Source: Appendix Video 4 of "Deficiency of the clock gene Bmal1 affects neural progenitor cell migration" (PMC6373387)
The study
The authors compare neural progenitor cells from mice lacking Bmal1, a core circadian clock gene, with cells from wild-type littermates, in the brain and in culture, and test the role of reactive oxygen species by adding catalase or hydrogen peroxide.

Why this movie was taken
It is one of four neurosphere recordings (wild type; Bmal1-/-; wild type with hydrogen peroxide; Bmal1-/- with catalase). This one shows Bmal1-/- cells with 500 U/ml catalase, an enzyme that breaks down hydrogen peroxide. Neurospheres (balls of progenitors grown from newborn mouse forebrain) were seeded on a poly-D-lysine-coated surface in migration medium without added growth factors. Single panel, phase contrast, no fluorescent marker, 100x magnification; no scale bar or clock. 25 frames, 60 min apart, covering the first 24 h after seeding. The authors measured distance from the sphere's edge to the front of the outermost cells.

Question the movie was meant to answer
How do the spheres and their cells behave over the first day when catalase is present?

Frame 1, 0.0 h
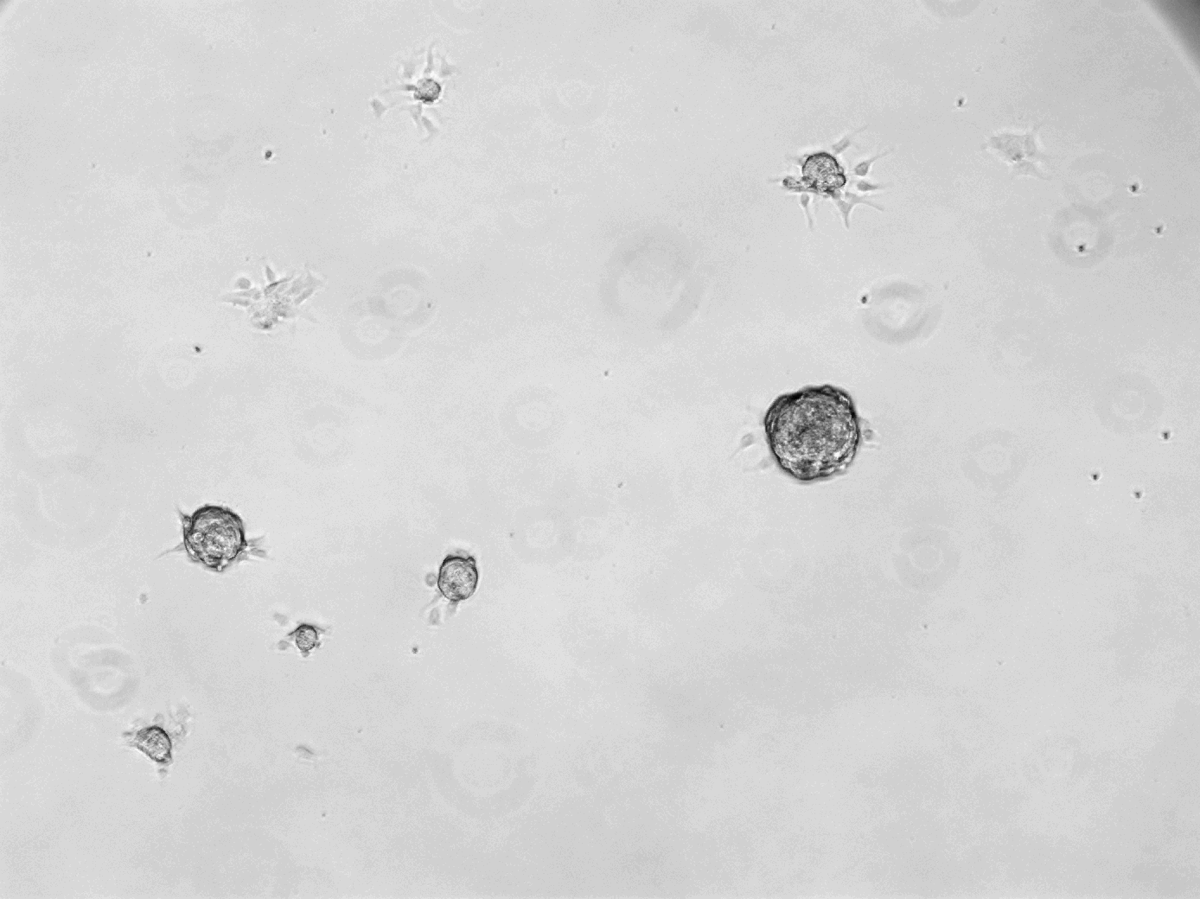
Neurospheres are balls of neural stem and progenitor cells held together by cell-cell adhesion. On poly-D-lysine, a positively charged coat, their cells can stick and crawl outward by extending a leading process, gripping the surface and pulling the cell body forward. Leaving out added growth factors removes a strong drive to divide, so outward spread should mostly reflect migration, with some division still possible.

These cells lack Bmal1. In other tissues, losing this clock gene weakens antioxidant defences and raises reactive oxygen species, which can disturb the cytoskeleton and adhesion. Hydrogen peroxide crosses membranes, so catalase in the medium can probably draw it out of the cells as well as clear it outside. The experiment asks how the cells move with that peroxide removed; this movie alone has no untreated comparison.

The spheres have already attached and begun to release cells. Around the small sphere near the largest one, spindle-shaped or branched cells point their processes radially outward. The largest sphere is still compact, thick enough to look dark, with only a few cells at its rim, while two small clusters have already flattened into thin patches. Small spheres probably open sooner because more of their cells touch the substrate.

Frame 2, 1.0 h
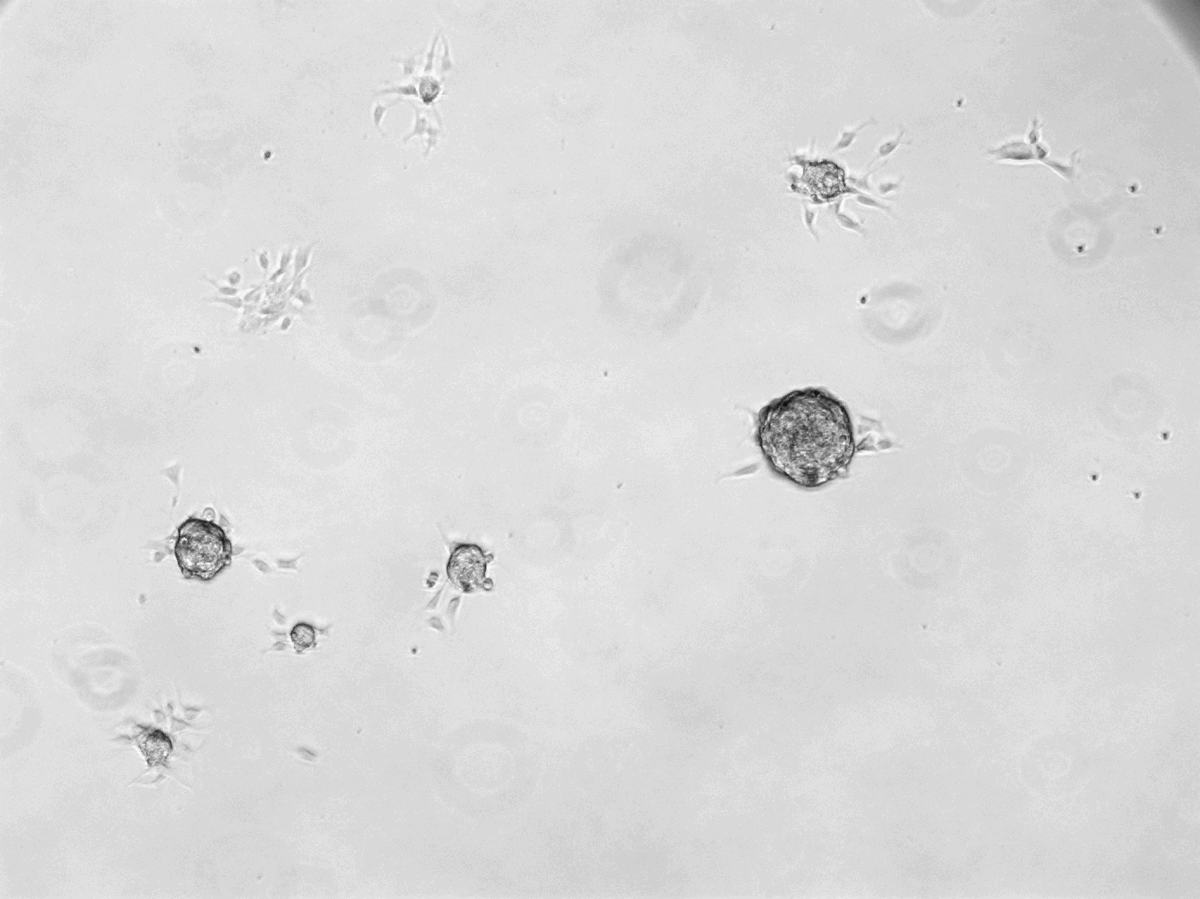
Individual progenitors are now pulling free of the spheres. Around the mid-sized sphere on the left, short rim processes have given way to whole cells on the substrate: two follow one another outward, the leader about one sphere diameter from the edge, and a third has left a different side of the rim. They are spindle-shaped with a forked or fanned front, as expected if actin-driven protrusion grips the coating and myosin then pulls the body forward.

That sphere and its neighbour also shifted in different directions while nearby debris stayed put, so this is not stage drift. Unbalanced traction from attached cells probably tugs spheres that are still loosely anchored, which slightly changes edge-to-front distance.

The flattened patches have loosened into separate elongated cells, so cell-cell contacts are giving way. The largest sphere remains compact, with few emigrants. Beside the neighbouring sphere, one cell has become rounded and two-lobed, possibly dividing, though a dying cell could look similar.

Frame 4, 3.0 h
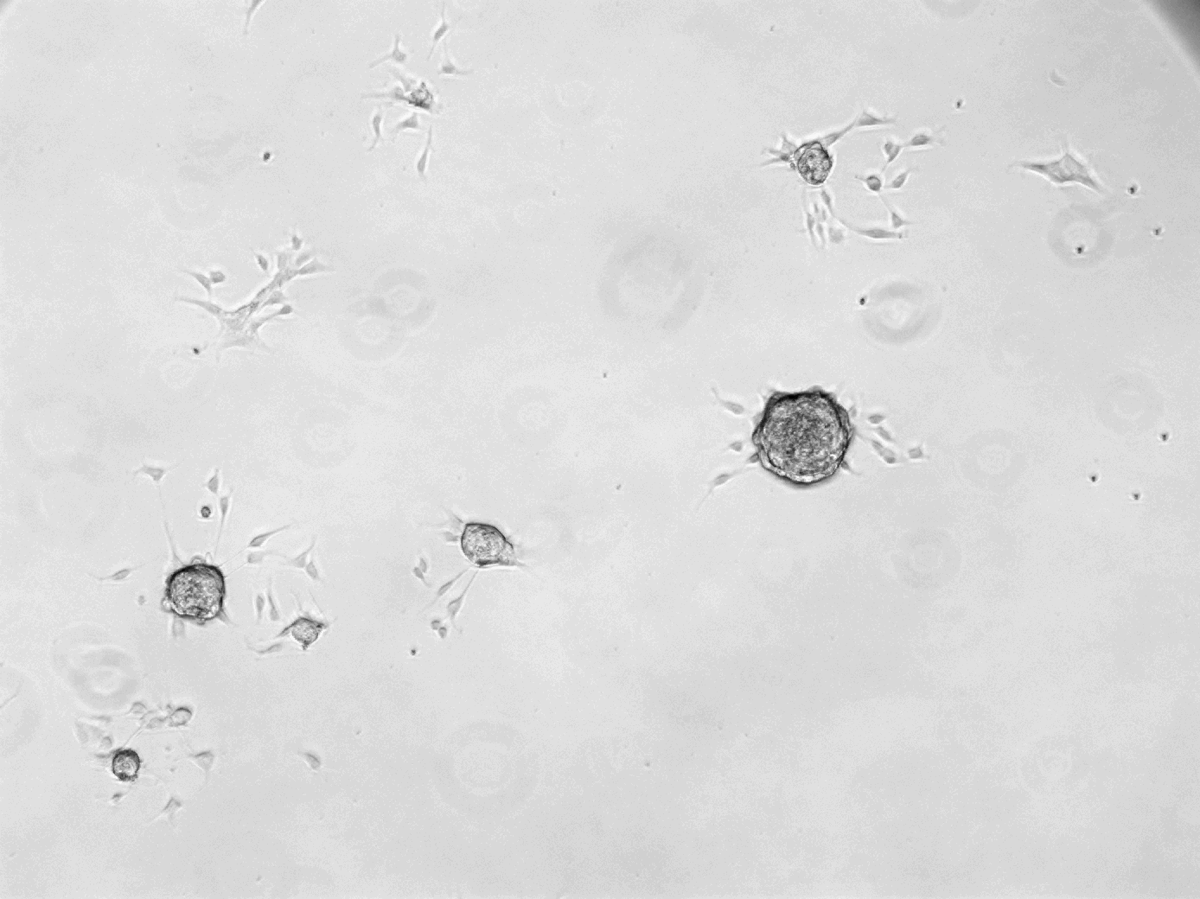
Progenitors keep leaving the spheres, many still tied to them. Around the left mid-sized sphere, several cells have moved well clear, two of them joined to the rim by long thin processes. Some of these tethers are drawn out more by the sphere than by the cell: between 1 and 3 h the sphere slides about 0.7 of its own diameter away while the farthest tethered cell gains almost no ground outward.

The middle sphere withdraws in the same way from two tethered cells whose bodies hardly move. The tethers therefore don't set the net direction; cells gripping the far side or underneath probably do, and the rear contacts yield without breaking. This sliding adds to edge-to-front distance without any crawling.

The upper-right and lower-left spheres have shrunk as cells left them, while the largest remains intact, with a few more emigrants on both flanks.

Contact loss is not one-way: the upper patch has reorganised into a branching chain.

The two-lobed cell has respread, with a close pair now in its place, which favours division over death. A nearby leader rounded, then became two small bodies, possibly another division.

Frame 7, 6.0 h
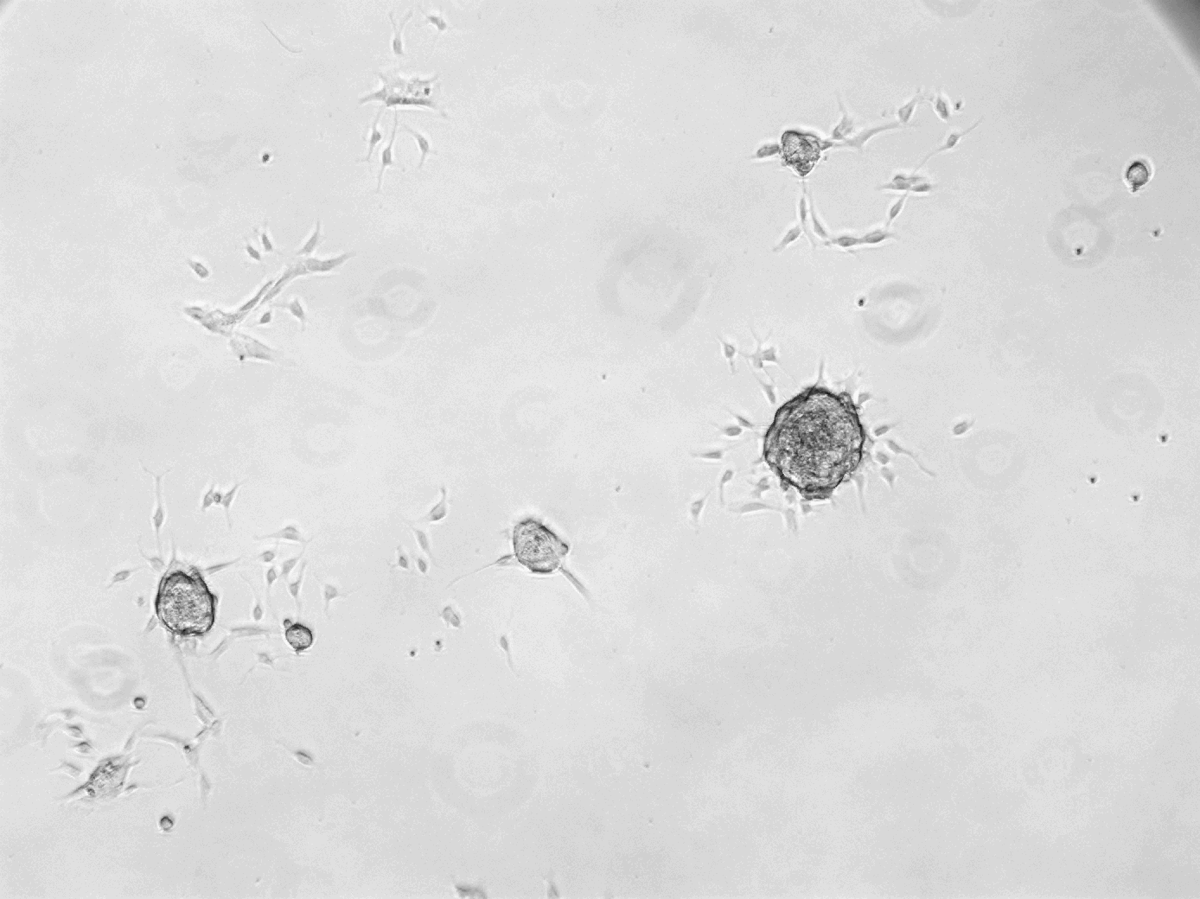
The largest sphere has now joined in fully: progenitors leave around most of its circumference instead of from two flanks, and its rim became scalloped with bulging cells as surface cells probably loosened their contacts. It has not shrunk, so it still holds a large reserve.

Cells now link whole spheres. By 5 h a stout process from the left sphere meets the chain of cells leading to the lower-left sphere, and the link persists, thinner, at 6 h.

Cluster opening is reversible. The lower-left sphere and the small upper one have flattened, yet the spread patch at far right pulled in its processes within an hour and stayed balled up, too long for simple mitotic rounding. Contractility and cell-cell adhesion probably outcompeted its grip on the substrate.

Emigrants of the upper-right sphere line up end to end in an arc, suggesting they hold or follow one another.

The middle sphere slid about another diameter from its emigrants, slowing each hour, with a stout process ahead; this supports far-side traction. Of the rounded leader's two small bodies, one probably respread and the other probably stayed small, dark and still, so division there is uncertain. Nearby, a cell probably just freed from its tether became two-lobed at 4 h and still looks double at 6 h, possibly a division.

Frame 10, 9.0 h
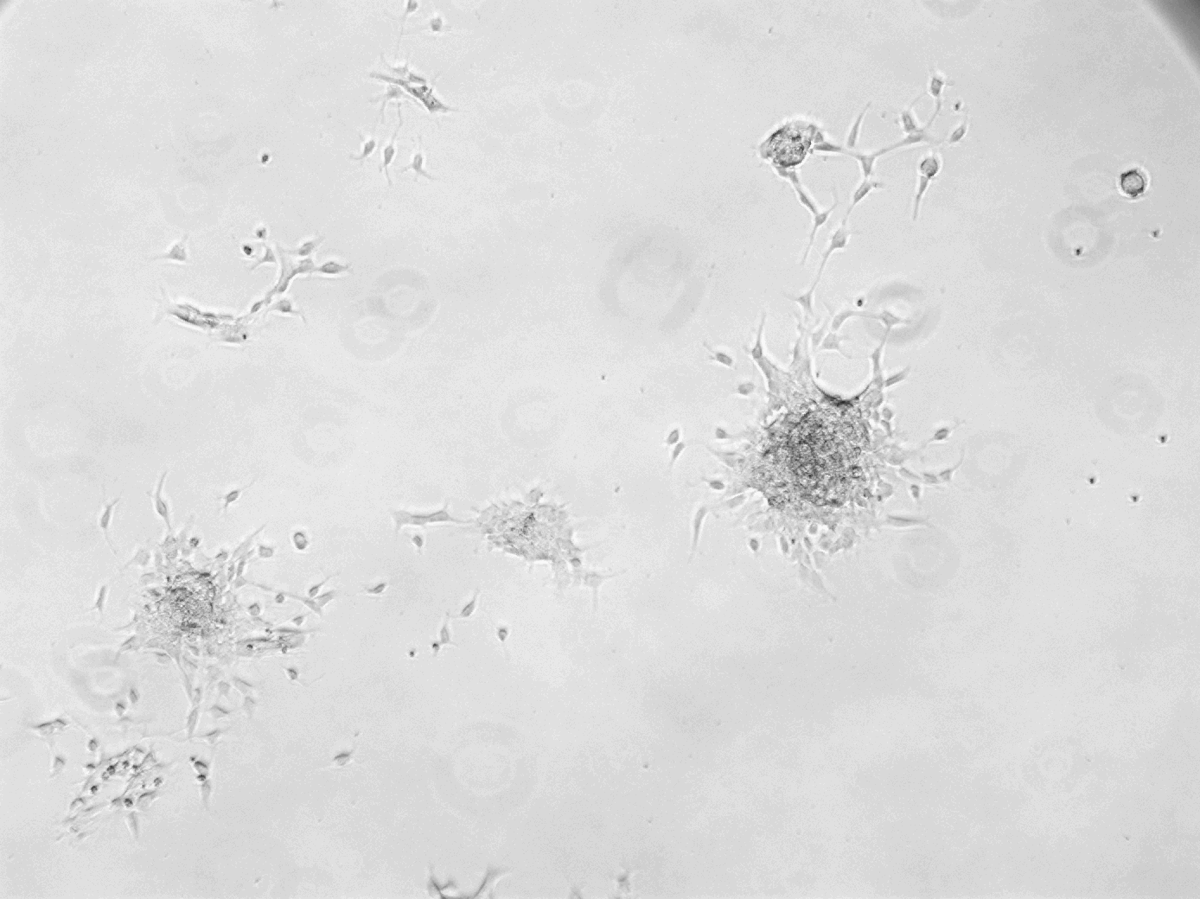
The spheres have shifted from shedding single cells to spreading as whole aggregates. The three larger spheres lose their sharp rims together, between about 6 and 8 h: the middle one thins almost to a sheet, the left one opens most abruptly, and the largest spreads more gradually around a thick core. Crowded skirts of cells replace the rims, so substrate adhesion probably now outweighs the cell-cell cohesion and cortical tension that kept them round. The middle sphere's sliding has nearly stopped as it flattened, as expected when its grip becomes broader and more balanced.

Neighbours also merge: a cord of cells joins the left sphere to the small sphere beside it by 7 h, and by 8 h both share one skirt. In the flattened lower-left group, small dark rounded cells gather by 8 to 9 h; they could be dying, dividing or poorly attached.

Tension persists locally: between two anchored groups, the largest sphere's margin is pulled into a smooth inward arc, probably by actomyosin along an unattached edge. The far-right cluster is still balled up.

The upper-right sphere's cell arc has rearranged into a branching chain that now reaches the largest sphere's emigrants; attraction between spheres remains unproven. As sphere edges advance, edge-to-front distance can understate outward movement.

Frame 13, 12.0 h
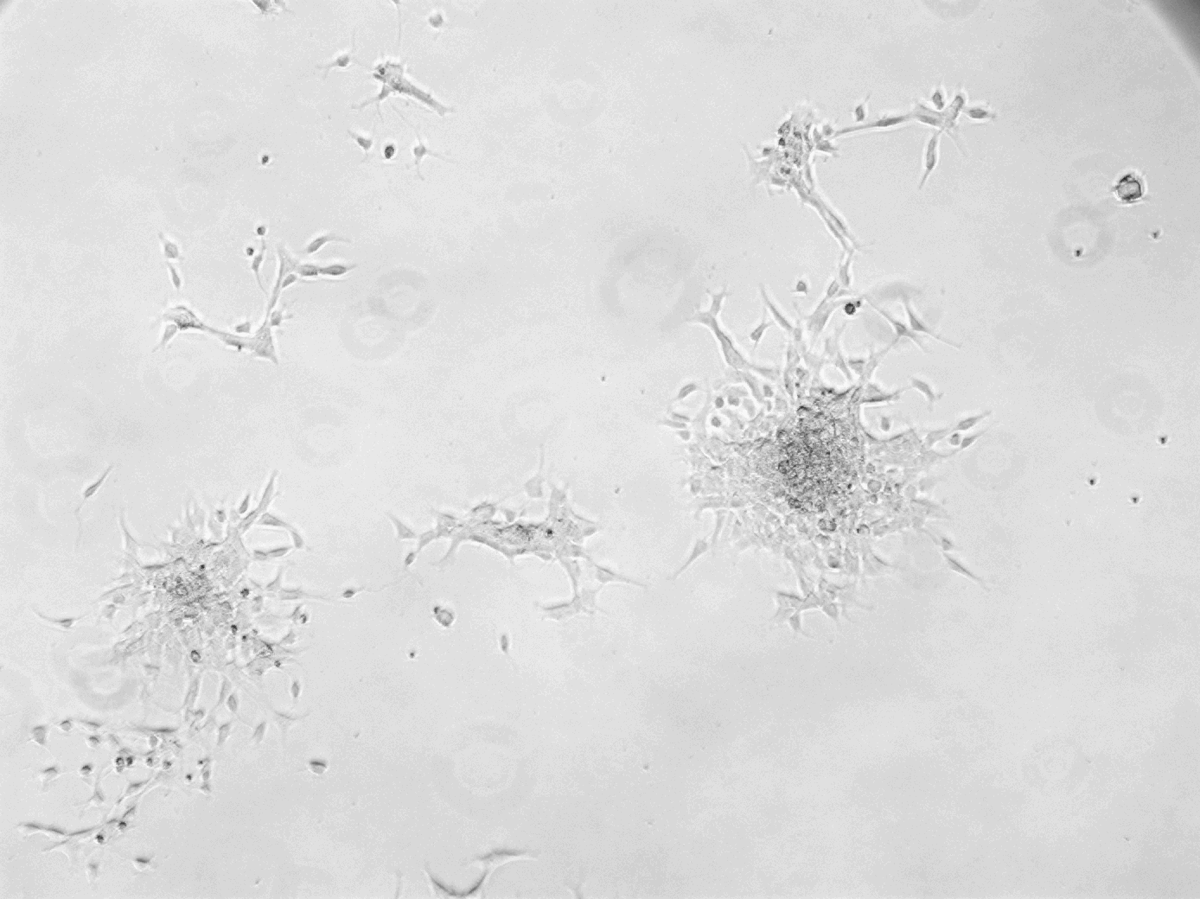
Collective spreading now dominates: the largest sphere feeds cells from its thick core into a broad, thin skirt, so the dark core shrinks while the margin nearly reaches cells that earlier stood apart. Its smooth arc narrows through 11 h and is crowded with cells by 12 h, probably because migrating neighbours occupy the unattached gap. The left sphere has also lost most of its thick core.

Cohesion persists, but is remodelled. Between 9 and 10 h, a strand from the upper-right sphere meets the chain leading to the largest sphere; by 11 h that chain has lost its link to the outer branch. Cells then form a stouter, direct bridge as the small sphere loosens. Swapping contacts this quickly suggests dynamic adhesion, with tension probably straightening the strands.

The middle sheet has drawn into branching cords, so flattening didn't end its contractility. A dark, rounded cell at the bridge's base persists from 11 to 12 h; dying or dividing remains unresolved.

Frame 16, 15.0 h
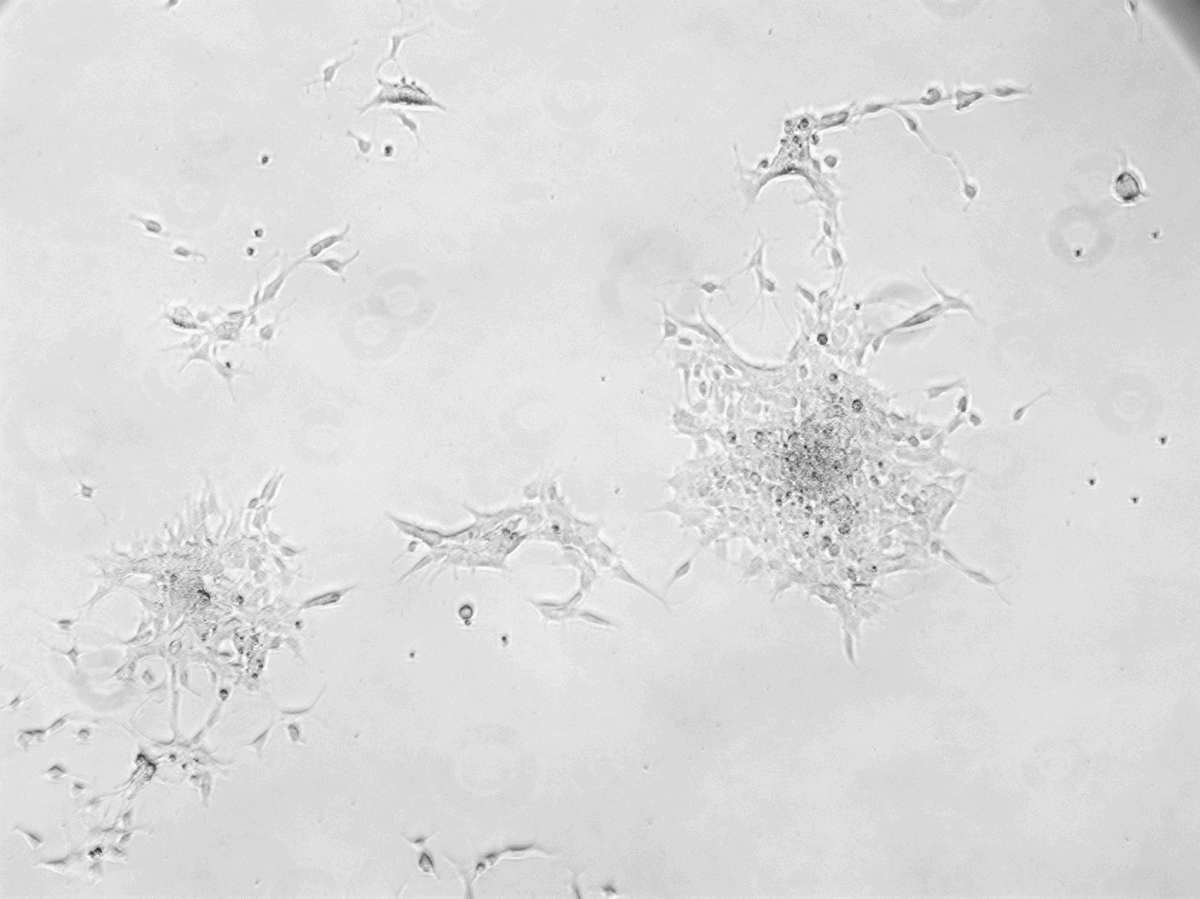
The largest sphere is turning from a ball into a sheet: its thick core keeps shrinking while progenitors fill in the skirt, which is now nearly continuous. More small, rounded cells sit over this sheet; they could be dividing, dying or not yet spread.

Contractility still shapes the groups. By 15 h a new smooth arc spans the gap between an anchored strand and the bridge base, and the upper-right sphere has drawn into a compact wedge with its own taut, concave edge. Its outer branch instead stretches into single file, one cell crawling away on a long, thin tether. The bridge thins into a beaded line of cells, so it looks more like a migration path than a fixed cable.

The dark cell at the bridge base has stayed round for about four hours, which makes ordinary mitosis unlikely; it shifted toward the sphere, probably carried by neighbours. Below the middle group, a lone spindle cell rounded by 13 h and stayed small, dark and still, which favours death.

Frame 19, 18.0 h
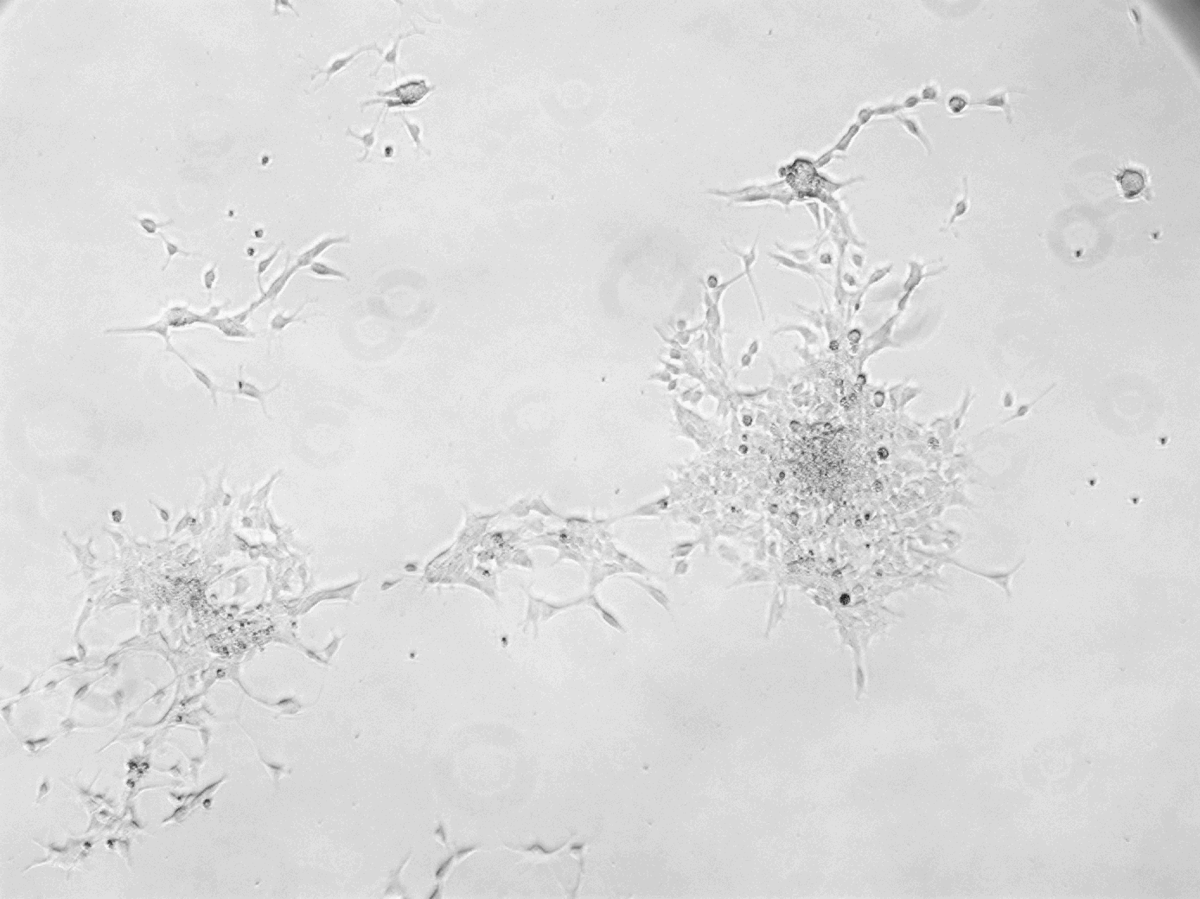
The groups are now linking into a network. Between 16 and 18 h the middle sheet reaches both ways. On one side a stray cell nearly spans the gap to the left sphere's skirt at 17 h, but the gap is open again at 18 h; on the other, the sheet joins the largest sphere's rim through a fine strand. The left sphere's skirt opens into looped cords, probably as contractile cells stay attached at junctions.

Small groups recompact as the large one spreads: the upper-right sphere draws from a taut wedge into a ball, shifting toward the largest sphere, while its bridge widens into a braid of several cells. Cohesion and tension probably outcompete its grip. The cell on the long outer tether is free by 18 h, so that attachment was lost. The largest sphere's arc breaks up, leaving a curved cord, and a close pair of small cells in the gap could be new daughters.

Below the middle group, the small dark cell is still in place at 18 h, which strengthens the death reading. A larger rounded body nearby instead moves to the group's edge by 16 h and flattens against it by 17 h, so it was viable and had only let go for a time.

